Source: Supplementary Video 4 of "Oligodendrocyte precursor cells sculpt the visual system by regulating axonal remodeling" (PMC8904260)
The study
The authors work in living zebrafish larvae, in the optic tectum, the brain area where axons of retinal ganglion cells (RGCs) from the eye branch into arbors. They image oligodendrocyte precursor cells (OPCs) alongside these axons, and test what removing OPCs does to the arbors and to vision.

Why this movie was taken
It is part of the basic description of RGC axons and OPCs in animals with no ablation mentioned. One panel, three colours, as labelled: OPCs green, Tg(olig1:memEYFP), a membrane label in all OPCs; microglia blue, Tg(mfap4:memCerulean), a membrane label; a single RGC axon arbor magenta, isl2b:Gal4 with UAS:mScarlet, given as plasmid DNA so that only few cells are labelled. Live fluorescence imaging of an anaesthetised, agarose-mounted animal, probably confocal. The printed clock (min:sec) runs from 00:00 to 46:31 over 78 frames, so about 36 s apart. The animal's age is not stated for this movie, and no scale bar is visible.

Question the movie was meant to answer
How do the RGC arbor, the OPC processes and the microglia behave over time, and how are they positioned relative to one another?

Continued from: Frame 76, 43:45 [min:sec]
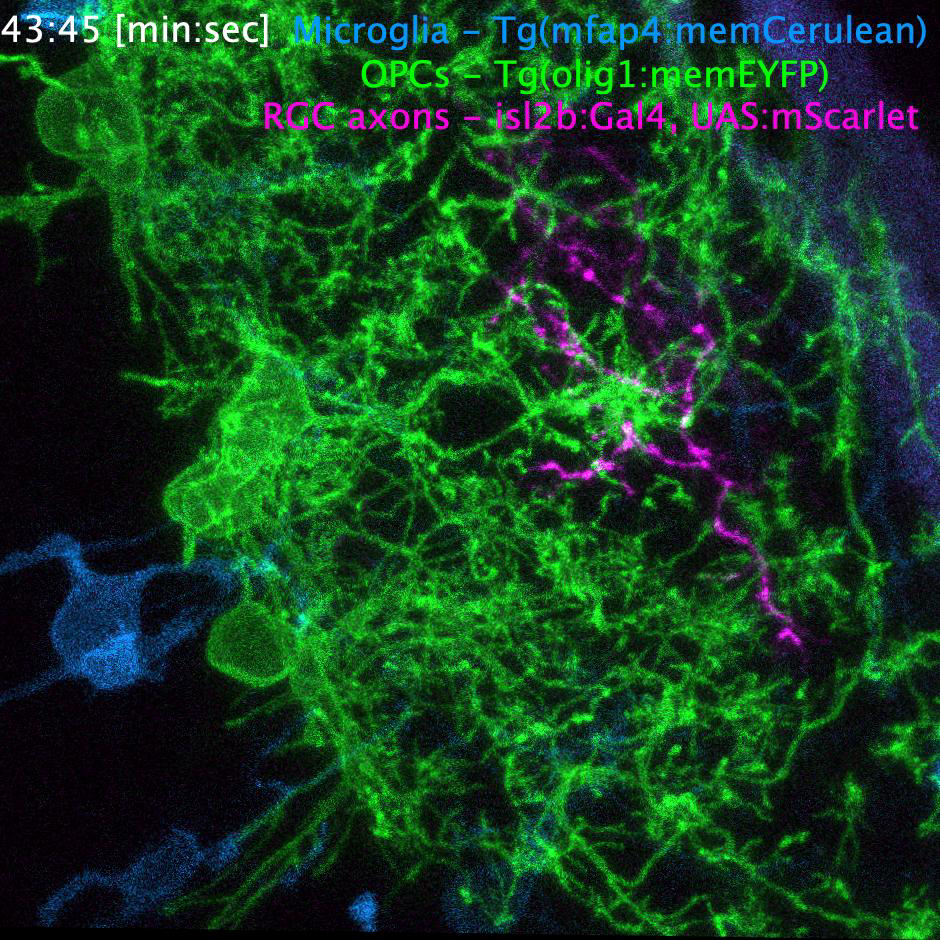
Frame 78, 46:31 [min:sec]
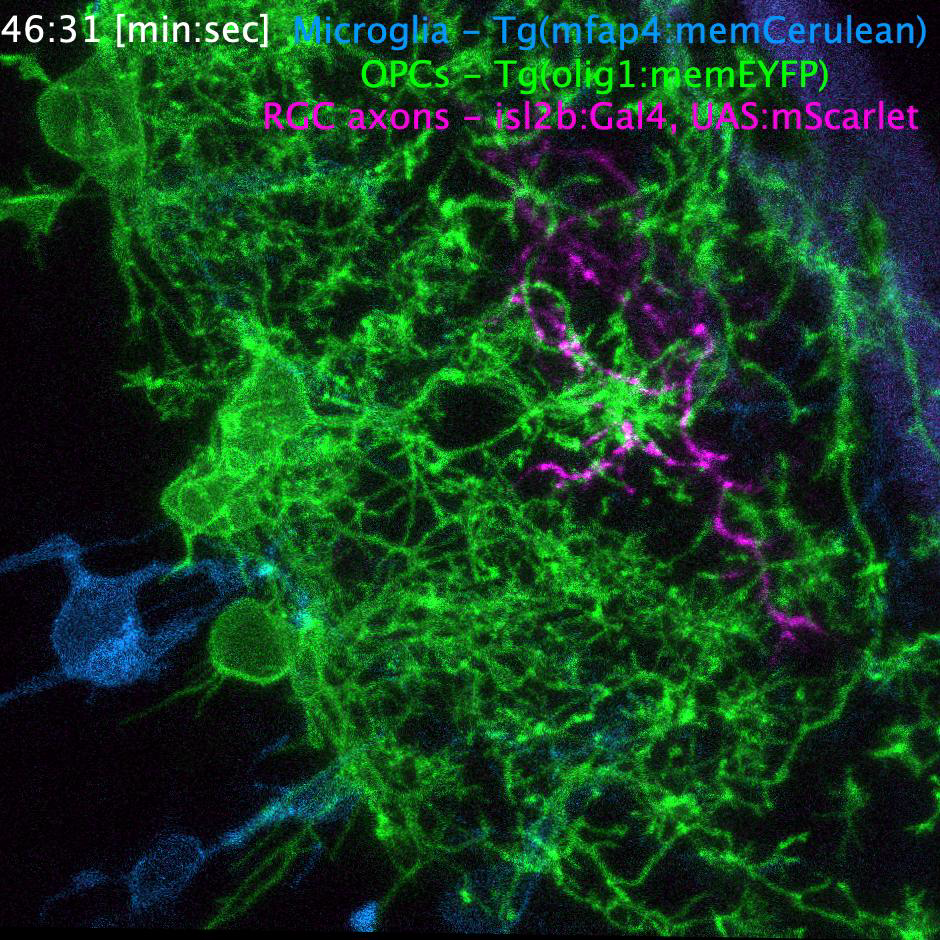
The microglial arm that had thinned to a strand beside the outward OPC bundle now refills and pushes back to the OPC tract, so its withdrawal was again temporary. At 45:08 the arm is thick only partway along. By 46:31 the thick part reaches the tract and spreads against it, while the cell's outer part shrinks to an oval. This order suggests cytoplasm and membrane moving into an actin-driven arm, perhaps the start of migration. The OPC tract persists where the signals meet, and some bundle processes remain while the outermost fades. The rounded OPC extends a long, fine process outward.

The RGC axon keeps its framework, but its compact lower end splays into a small fork after 45:08, with OPC processes nearby and no microglial process visible there, again favouring intrinsic exploration.

Over about 106 minutes, OPC processes enmesh this arbor throughout while individual tips turn over; microglial probing stays mostly at the margins. This is proximity, and does not show that OPCs control the axon.

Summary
In the tectal neuropil, a persistent RGC arbor lies within a mesh of OPC processes whose somata sit mainly at the margin, while microglia survey mostly from the periphery. Over about 106 minutes (the clock passes the hour; frames are about 83 s apart), each component keeps some structure and remodels the rest.

The large microglial cell rounds up by 09:41, probes the neuropil edge from about 12 minutes, repeatedly rebuilds its arms through 1:03:38, and withdraws between about 1:09 and 1:13. A bright microglial cell on the margin nearest the arbor had already pulled back by 09:41. Another microglial arm pushes back to the OPC tract at 1:46:31. Cytoskeletal surveillance, perhaps with aborted phagocytic cups, probably explains these cycles; no cargo uptake was clearly seen.

OPCs retract outer processes early and regrow a loose bundle by 1:39. One soma rounds up by about 1:25. Inside the neuropil their fine tips turn over without the mesh dispersing, but two dense tufts build up, one beside the arbor's central branches and one where the large microglial cell had been probing.

The RGC axon keeps its main framework while twigs come and go. Its lower end extends thin processes repeatedly, then lengthens and forks by 1:46:31. A thin central branch grows past the OPC tuft by 1:16 and fades by about 1:44. The whole arbor's mScarlet signal dims at about 1:04–1:06, so faint branches late in the movie may be under-detected.

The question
The movie answers this partly. It clearly shows position: OPC processes interlace with the arbor throughout, while microglial bodies stay peripheral and no bright microglial process was seen beside the remodelling twigs; only faint strands with microglial label lie near the axon. It also shows different dynamics: large reversible microglial arms (00:00, 22:08, 1:03:38), withdrawal of one microglial cell (1:09–1:13), OPC tip turnover within a lasting mesh, and a stable axon framework with changing twigs. It does not establish membrane contact, synapses, engulfment or causation. Only one arbor is followed, unlabelled axons are invisible, and thin processes outside the imaged depth could be missed.

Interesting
First, OPC processes gather at a central branching region of the arbor: a dense tuft is clear by 49:48, persists, and opens into radiating processes by about 1:40. Its share of the OPC signal rises modestly, by about a quarter over the movie. OPCs may be responding locally to this axon or its neighbours; depth could contribute. Sparse OPC labelling, volumetric imaging, and synapse or calcium reporters could test it.

Second, as the large microglial cell leaves, the OPC branch its arm had overlapped thickens and sprouts, with OPC signal about doubling between 1:02 and 1:21. OPC membrane may be filling freed space. The timing is clear; the cause is a guess. Selective microglial removal could test it.

Third, a spot of OPC label stays within a faint round microglial profile from about 1:24 to the end and brightens. It is the best candidate for engulfed OPC membrane, but an overlying process tip would look the same in this view. Optical sections or a lysosomal reporter would decide.

Fourth, one angular OPC (22:08) is round by 1:29:55 and still round at 1:46:31, yet keeps fine processes. It could be preparing to divide or simply changing shape. Rounding is clear; division is speculative and was not seen. Longer imaging with a nuclear or cell-cycle reporter would distinguish these.

Fifth, microglial arms overlap OPC membranes near the paired somata throughout, although other arms come and go. This could be a stable signalling or anchoring site. Recurrent proximity is clear; function is a guess. Electron microscopy or contact reporters could test it.

